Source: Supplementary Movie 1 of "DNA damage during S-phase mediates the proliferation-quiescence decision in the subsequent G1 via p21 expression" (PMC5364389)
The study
The authors follow the CDK inhibitor p21 in single living cells and ask what part it plays in cell cycle control when no DNA-damaging agent is added. They use hTert-RPE1 cells, a non-transformed human line, with fluorescent tags placed on the endogenous genes.

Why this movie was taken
It is part of the basic description of the tagged line. The cells are asynchronous and untreated. Green is p21-GFP (both alleles tagged); red is mRuby-PCNA (one allele tagged), used to track nuclei and to tell cell cycle phase: textured PCNA and foci mark S-phase, foci are strongest at the S/G2 transition and then disperse, leaving PCNA even across the nucleus. Overlap of the two colours looks orange to yellow. There is one merged panel. The methods give live imaging on a spinning disk confocal with a 20x objective, every 10 min; the printed clock runs from 0 to 42 h 30 min over 256 frames. No scale bar is given.

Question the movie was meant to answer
How does p21-GFP level behave, from cell to cell and over time within one cell, in a population growing without added damage?

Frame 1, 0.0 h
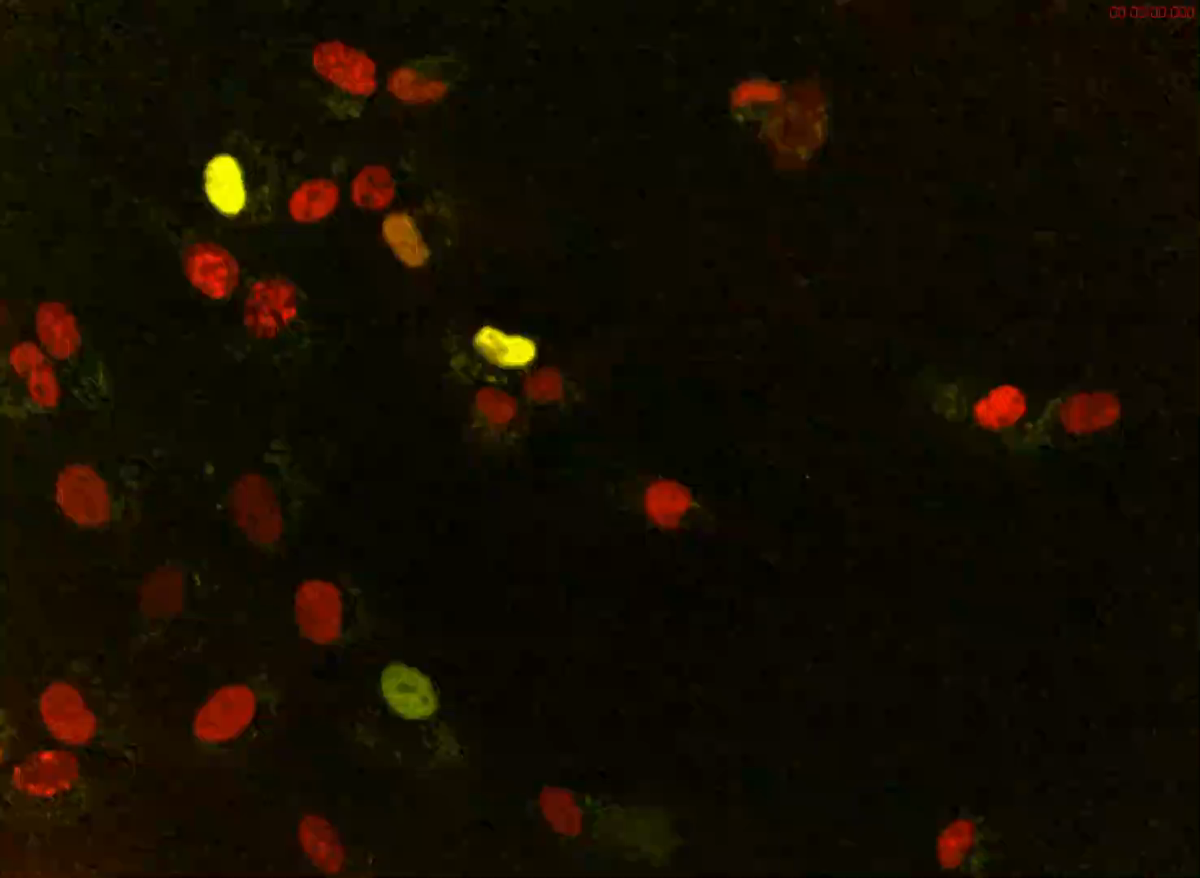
These RPE1 cells are cycling without added damage, and each must decide after division whether to commit to another round of replication or pause. p21 weighs on that choice: known from other work, p53 drives its transcription, it inhibits cyclin-CDK complexes, chiefly CDK2, and also binds PCNA. In S-phase, the ubiquitin ligase CRL4-Cdt2 destroys p21 on chromatin-loaded PCNA, with SCF-Skp2 also contributing to its turnover. Because both tags sit on endogenous genes, p21-GFP and mRuby-PCNA should follow natural regulation, and the movie asks how p21 varies between cells and within one cell over time.

The population already starts out split. Most nuclei show PCNA with little detectable p21, while a handful hold p21: two nuclei are very strong, one of them bilobed, and two are intermediate. The display is probably saturated in the strongest, so their levels cannot be ranked. Several p21-low nuclei carry textured or focal PCNA, placing them in S-phase, as expected if replicating cells clear p21. One p21-positive nucleus has relatively little PCNA, which would suit a cell withdrawn from the cycle, but a single frame cannot separate lasting arrest from a passing G1 or G2 state. The faint cytoplasmic speckle is probably autofluorescence rather than p21.

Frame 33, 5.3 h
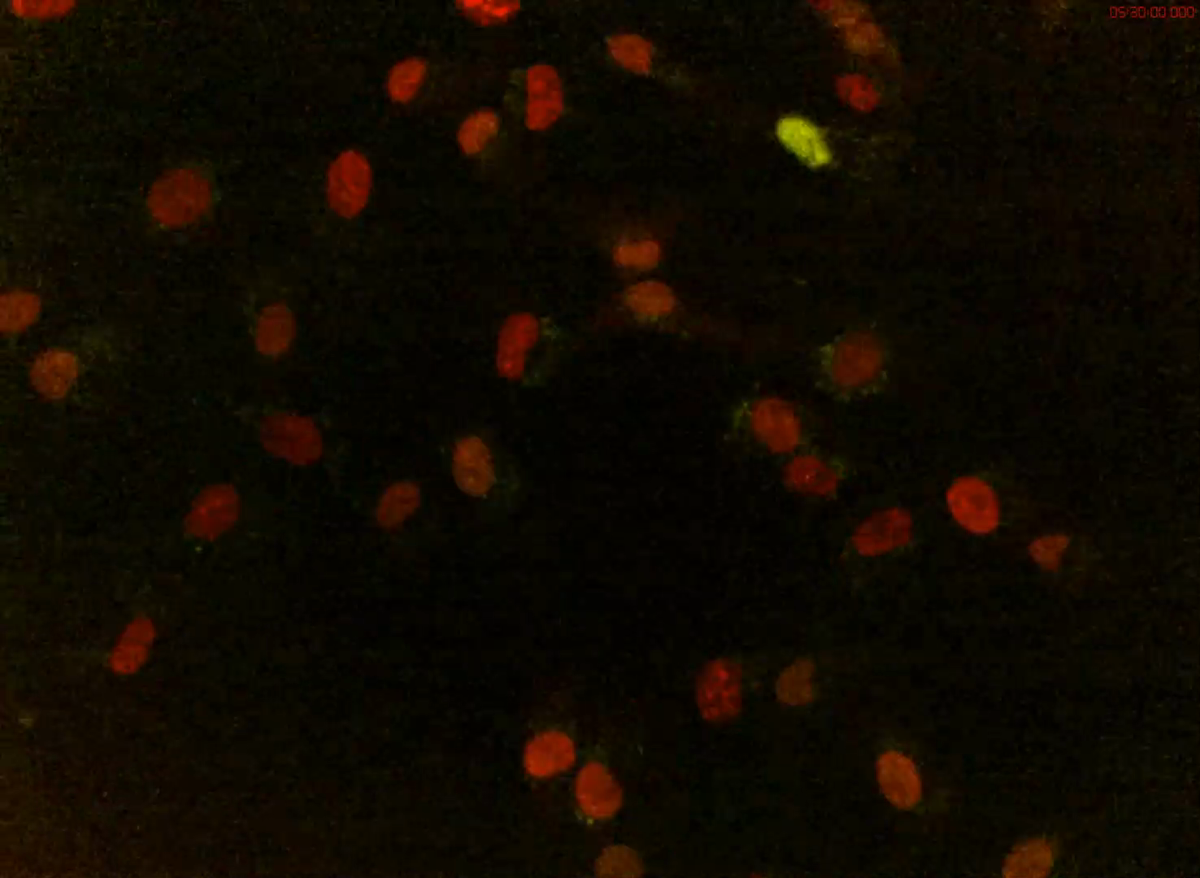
One p21-positive cell suddenly sheds its inhibitor while another holds it. The PCNA-poor nucleus at lower left-centre keeps its p21 until about 0.8 h, then has none by 1.2 h, without dividing and while its neighbours do not change. So fast a loss implies active degradation, probably by Skp2 or CRL4-Cdt2 as the cell re-enters the cycle, though no foci confirm S-phase. What remains is PCNA far below its neighbours' level, as RPE1 cells show when quiescent in other work (PMC5464964), so a p21-positive, withdrawn state can be reversible.

The bilobed nucleus, by contrast, stays strongly p21-positive for the full five hours or so, migrating without dividing. Traffic thins the rest of the bright class: the other strong cell crawled out of the field, and a third passed through. Because p21 turns over quickly in other work, a steady level probably means continued synthesis, though lasting arrest is not yet shown.

Among p21-low cells, division continues: in one, PCNA spreads through the cell as the nuclear envelope breaks down, and two adjacent nuclei, probably its daughters, follow. Nuclei with focal PCNA still lack detectable p21. Several evenly stained nuclei, including that pair, now show a weak p21 signal, perhaps early G1 accumulation, although dimmer mRuby and display scaling could exaggerate it.

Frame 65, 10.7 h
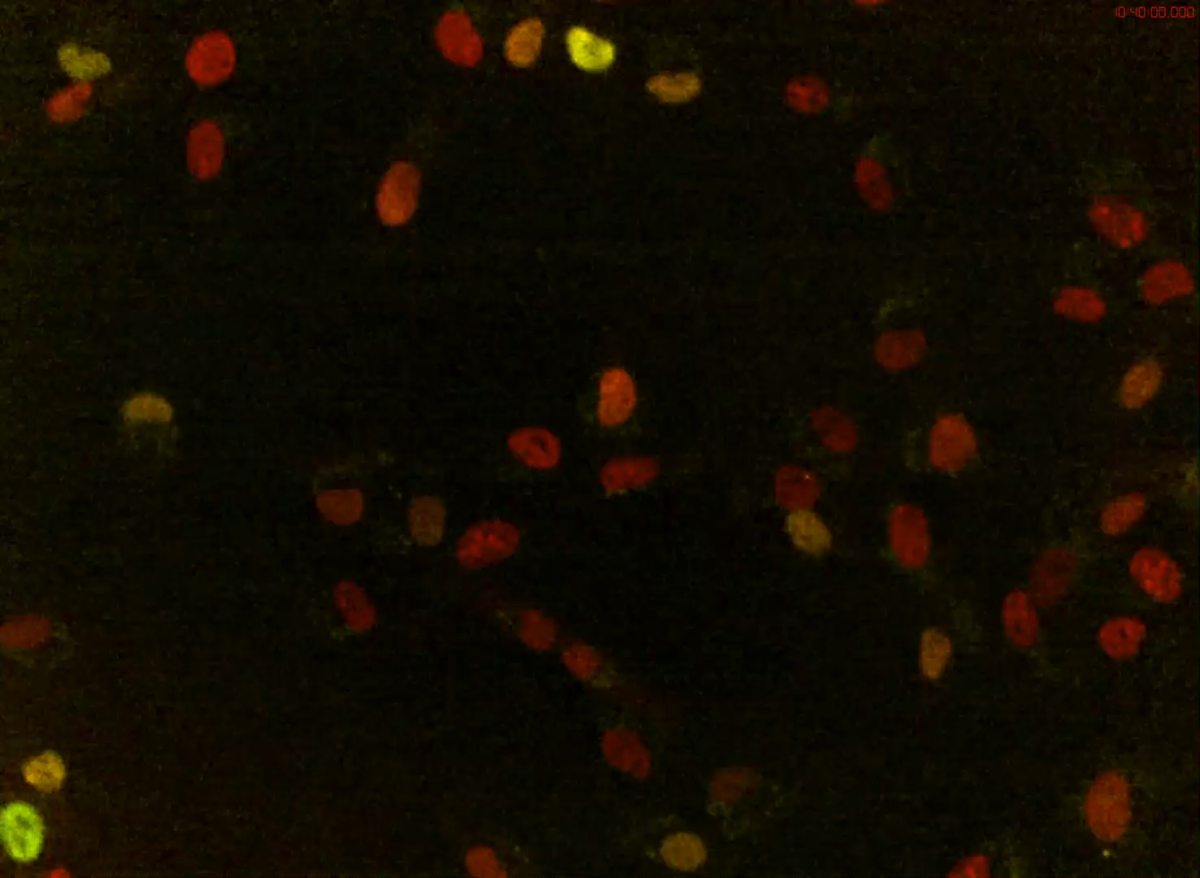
A strongly p21-positive cell gives up its inhibitor. The bilobed nucleus, bright since the start, fades from about 7.5 h and then loses its remaining p21 between 9.0 and 9.5 h, without dividing and while p21 in neighbouring nuclei holds. About nine hours of high p21 is therefore reversible. The nucleus left behind has little PCNA, as the earlier p21-losing cell did, and that signal probably recovers slightly by 10.7 h, which would suit a quiescent cell re-entering the cycle; no clear S-phase foci appear yet.

Alongside the very high and very low nuclei, a middle class of about ten now holds moderate p21. Several have even, rather weak PCNA and are small, as expected of G1. At about 7 h a small adjacent pair, probably new sisters, already showed p21, so inhibitor may be present soon after mitosis, inherited or newly made.

Entry into S-phase still goes with p21 loss: nuclei with strong PCNA foci near 8 to 9 h showed no detectable p21. Two of these, the central and upper-left nuclei, are now evenly stained, so they have passed S/G2. Both look slightly p21-positive, perhaps p21 recovering once replication-coupled destruction stops.

One bright nucleus near the top keeps high p21 for over three hours. The bright nucleus at the lower-left edge is probably another cell that migrated in.

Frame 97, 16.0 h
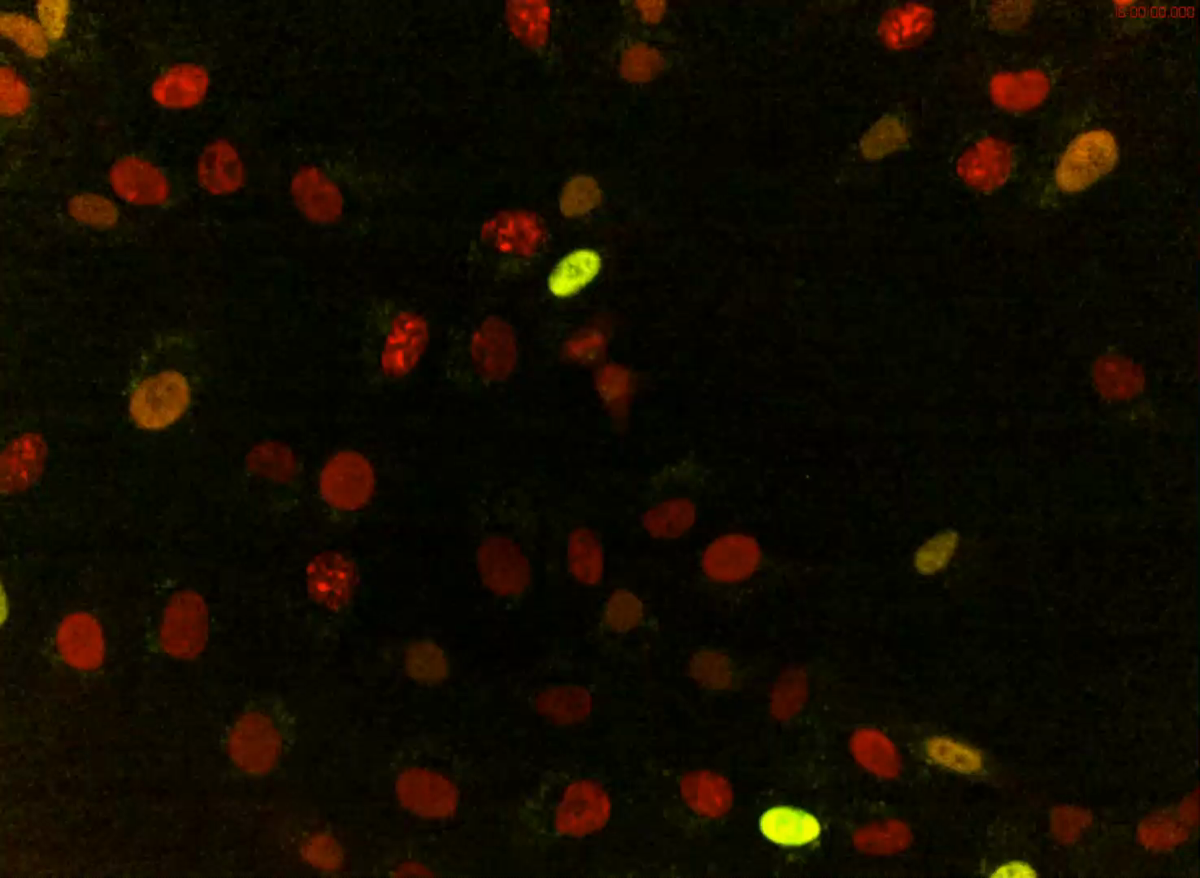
The central cell, earlier judged to be in G2, divides, which strengthens that reading. Its PCNA fills an enlarged, angular cell at about 11.5 h as the nuclear envelope breaks down, and by 12.5 h two small p21-positive nuclei lie side by side. Modest p21 before mitosis therefore does not block division here, and daughters can begin G1 already carrying inhibitor, whether inherited or newly made. Another evenly stained, p21-low cell appears to divide just before 16 h.

p21 can also build up gradually: the moderate nucleus beside the bright top cell grows steadily more p21-rich until about 15 h, probably because synthesis exceeds degradation. The bright cell itself has now held high p21 for over eight hours without S-phase foci or mitosis, consistent with prolonged arrest; its brief dimming is within display variation.

About seven nuclei now carry textured or focal PCNA, and none shows detectable p21, keeping replication and accumulation mutually exclusive.

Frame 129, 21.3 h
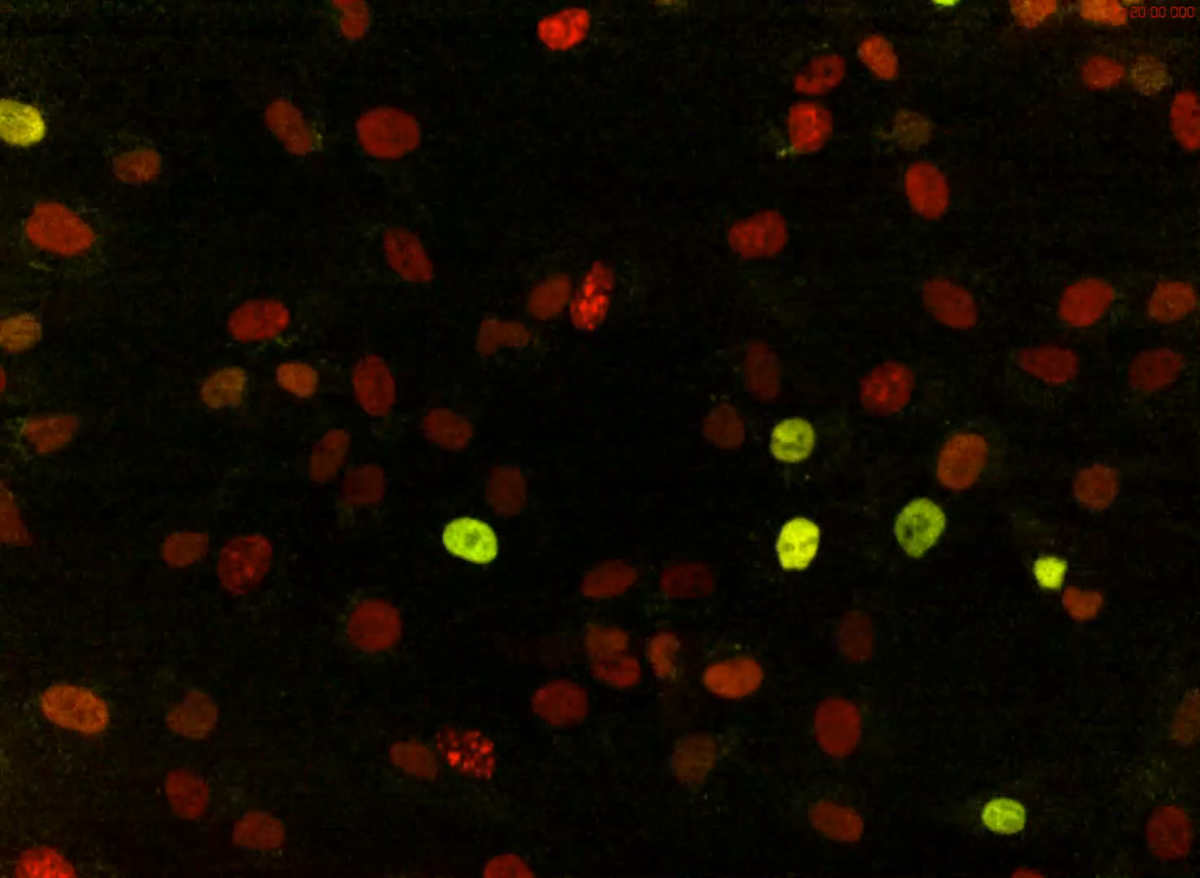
Cells with moderate and fairly high p21 are still dividing, and their daughters stay or become p21-rich. The clearest mother is a cell at the right edge, carrying substantial p21 and PCNA: its contents spread at 18.0 h as the nuclear envelope breaks down, two compact p21-positive bodies lie apart by 18.7 h, and one daughter is among the bright nuclei right of centre by 21.3 h. To the left, a moderate nucleus disperses near 17.8 h and two p21-positive nuclei replace it by about 18.2 h; both brighten as they crawl apart. In the lower right, p21 fills a whole cell at 19.5 h, and an hour later two compact, p21-bright nuclei flank that spot. Compaction would concentrate the signal, but the continued rise in the first two families suggests new synthesis in G1, perhaps driven by p53 responding to damage carried over from the mother's cycle.

A p21-low cell also divides, its PCNA dispersed at 17.8 h, and both daughters start p21-low, so inhibitor level may partly follow the mother's state.

The bright upper-central cell keeps high p21 for over 14 h since it was first seen, without S-phase foci or mitosis, strengthening the arrest reading. Nuclei with foci still lack detectable p21. Several other bright cells simply migrated in from the right or across the lower edge.

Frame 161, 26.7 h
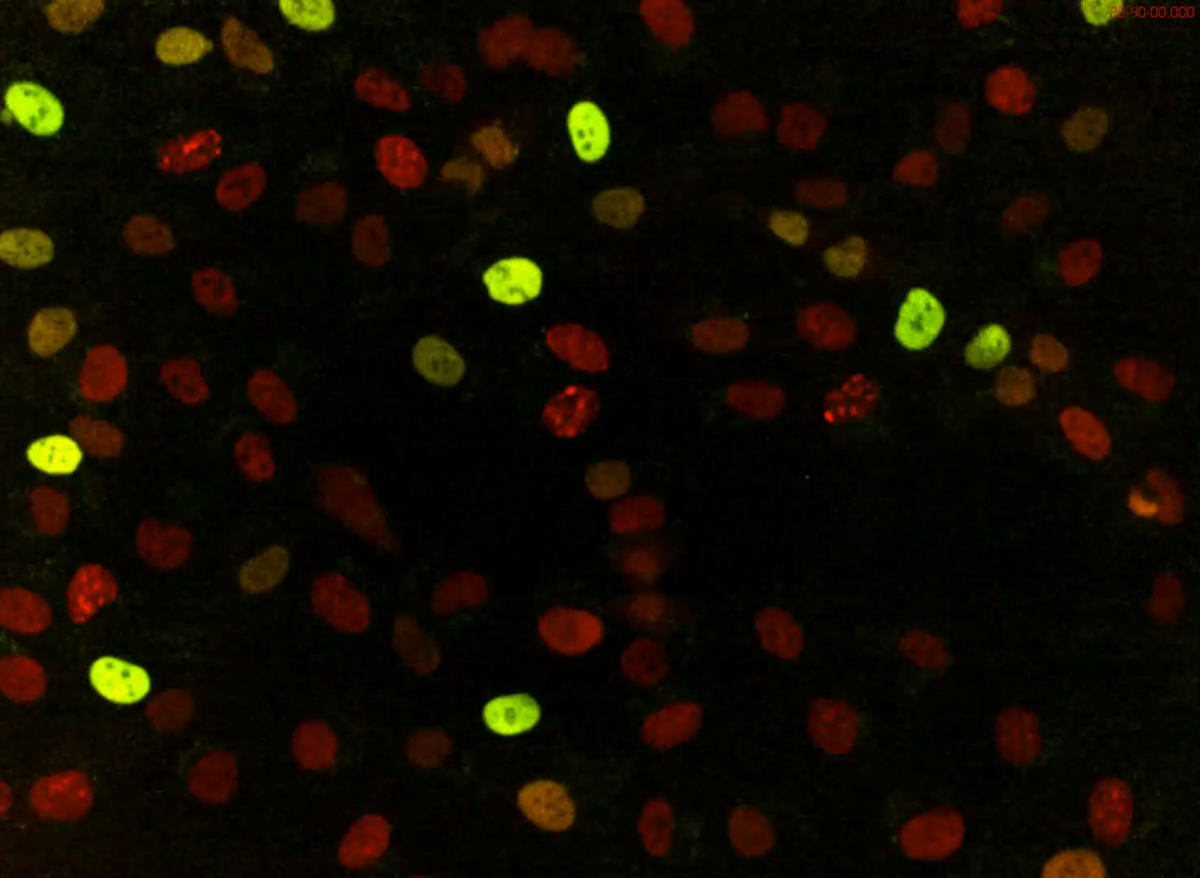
The p21-high state is holding in several cells at once, and two of them have a known origin. Of four strongly p21-positive nuclei followed through most of the five hours, the two left and centre were already bright or migrated in, while two right of centre are daughters of the p21-positive cells that divided near 18 h. All crawl without S-phase foci or mitosis, so daughters of p21-positive mothers can settle into high p21 rather than merely pass through it. A shared dip near 24.8 h is display flicker. The extra bright nuclei by the left and top edges largely migrated in.

A p21-low mother can also leave a daughter that switches on. Left of centre, a cell with no detectable p21 disperses PCNA at 21.8 h and a p21-low pair follows; one daughter stays low for about two and a half hours, then climbs from about 24.5 h to clearly moderate p21 by 26.7 h. This G1 rise must come from new synthesis outpacing degradation, not from inherited protein.

Other divisions give both outcomes. A cell disperses PCNA and some p21 at 25.8 h, and by 26.7 h two small, moderately p21-positive nuclei replace it. Another apparent new pair at 24 h is p21-low. Two nuclei that were textured at 25.8 h now carry coarser foci, probably late S-phase, without detectable p21.

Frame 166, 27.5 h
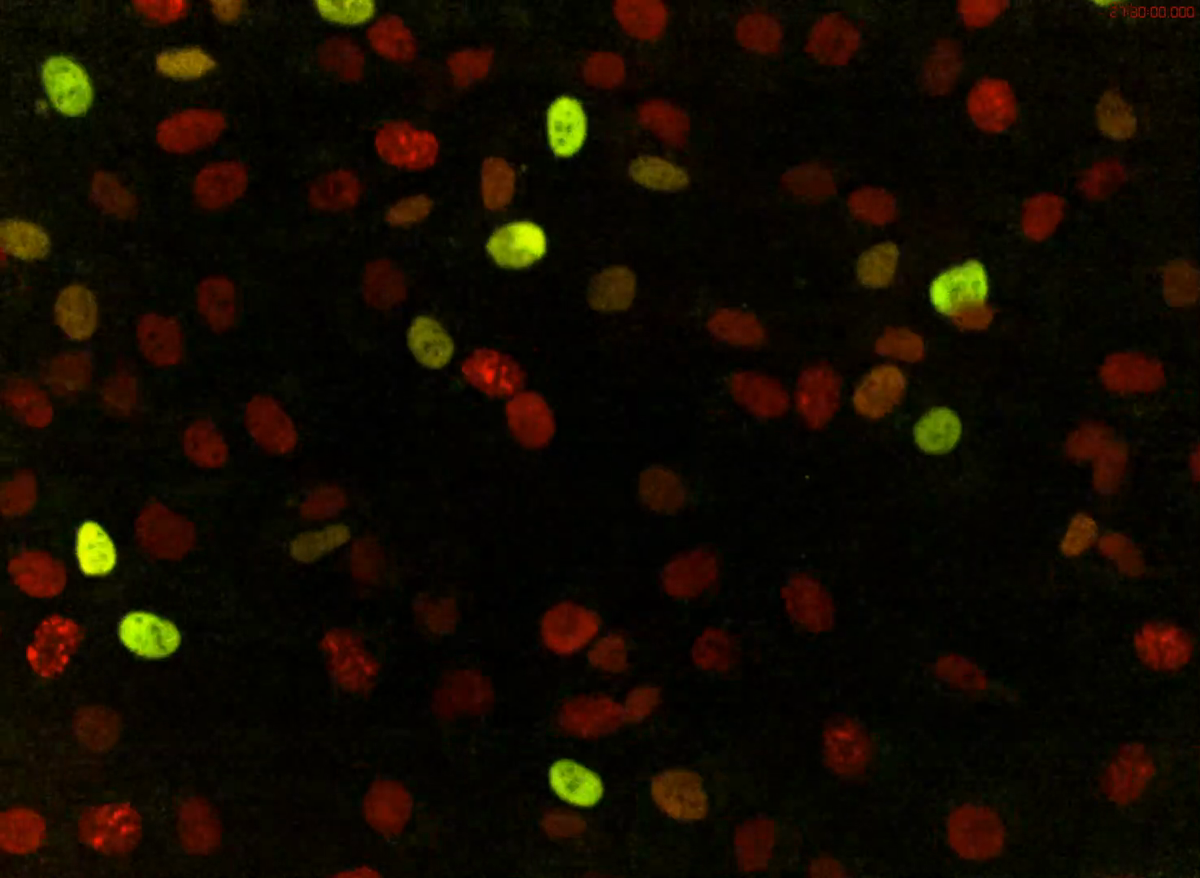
S-phase exit and p21 recovery can now be followed in the same cell. The right-central nucleus with the coarsest PCNA foci at 26.7 h becomes even by about 27.0 h, and over the next half hour it turns clearly p21-positive. This supports the earlier idea that p21 accumulates once PCNA unloads and CRL4-Cdt2 loses its platform, although the rise also needs ongoing synthesis, perhaps p53-driven after replication stress. Recovery is not uniform: a central nucleus and one at the upper left also lose their foci yet remain p21-low, so synthesis or timing probably differs between cells. Their neighbours still showing foci, including one just above the central nucleus, have no detectable p21.

Three p21-low cells, two on the left and one on the right, disperse or enlarge their PCNA signal, then are each replaced within about 10–20 min by a p21-low pair. The strongly p21-positive cells neither replicate nor divide, though the interval is too short to add much to the case for arrest.

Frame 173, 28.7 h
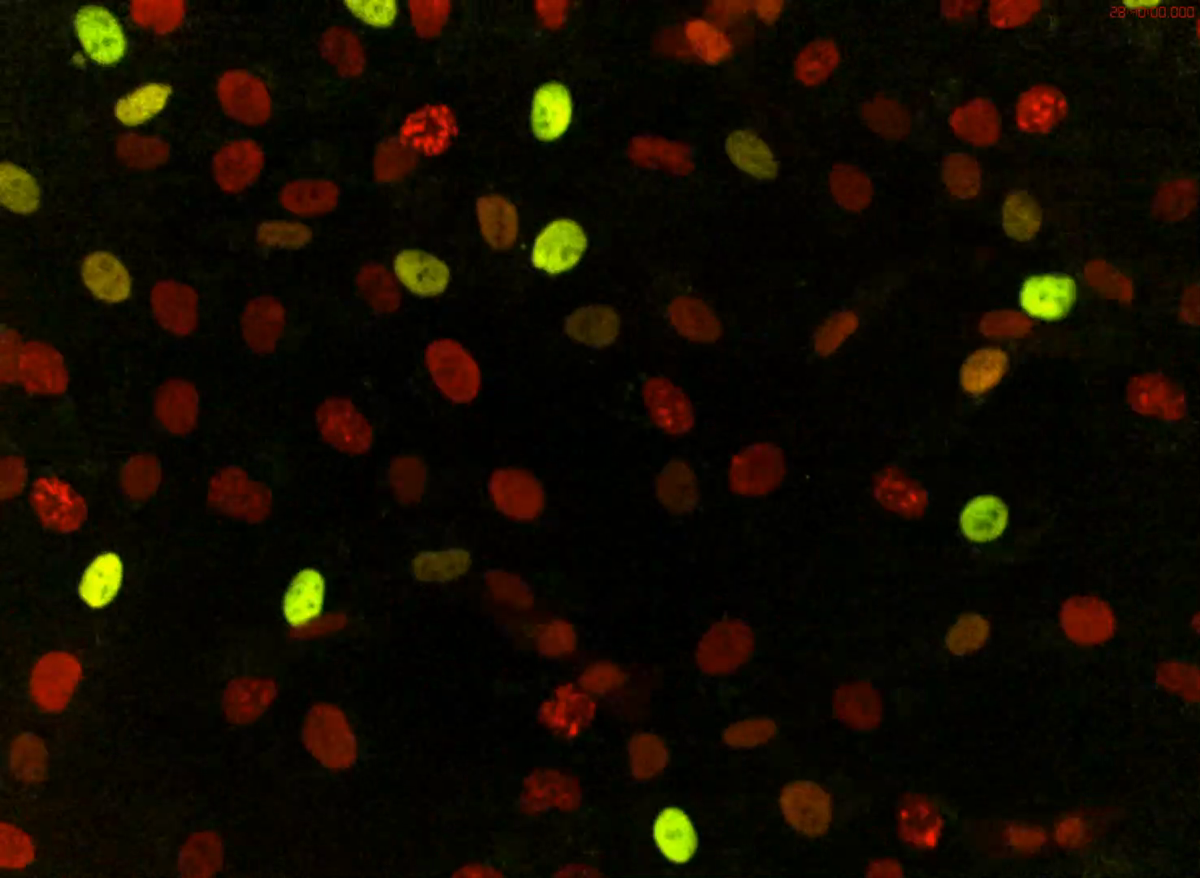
Leaving S-phase does not by itself bring p21 back. Five nuclei (lower left, lower left-centre, central, right-central and right) lose coarse PCNA foci and become even, the right-central one within about 10 min near the end. All remain p21-low, even about 50 min later in the lower-left nucleus. The central nucleus already even at 27.5 h is also still p21-low, whereas the earlier recovering cell to its right keeps its p21. Unloading PCNA probably removes the CRL4-Cdt2 brake, but accumulation then depends on synthesis, perhaps set by how much p53-activating damage each cell carries.

Replication itself still excludes detectable p21: PCNA coarsens into foci in a left-edge nucleus beside a p21-rich cell, and in one at upper left-centre.

Two p21-low cells divide, one below centre (PCNA dispersed at 28.0 h) and one at the lower right, and both daughter pairs begin with little p21. The strongly p21-positive cells neither replicate nor divide; their shared dips are flicker.

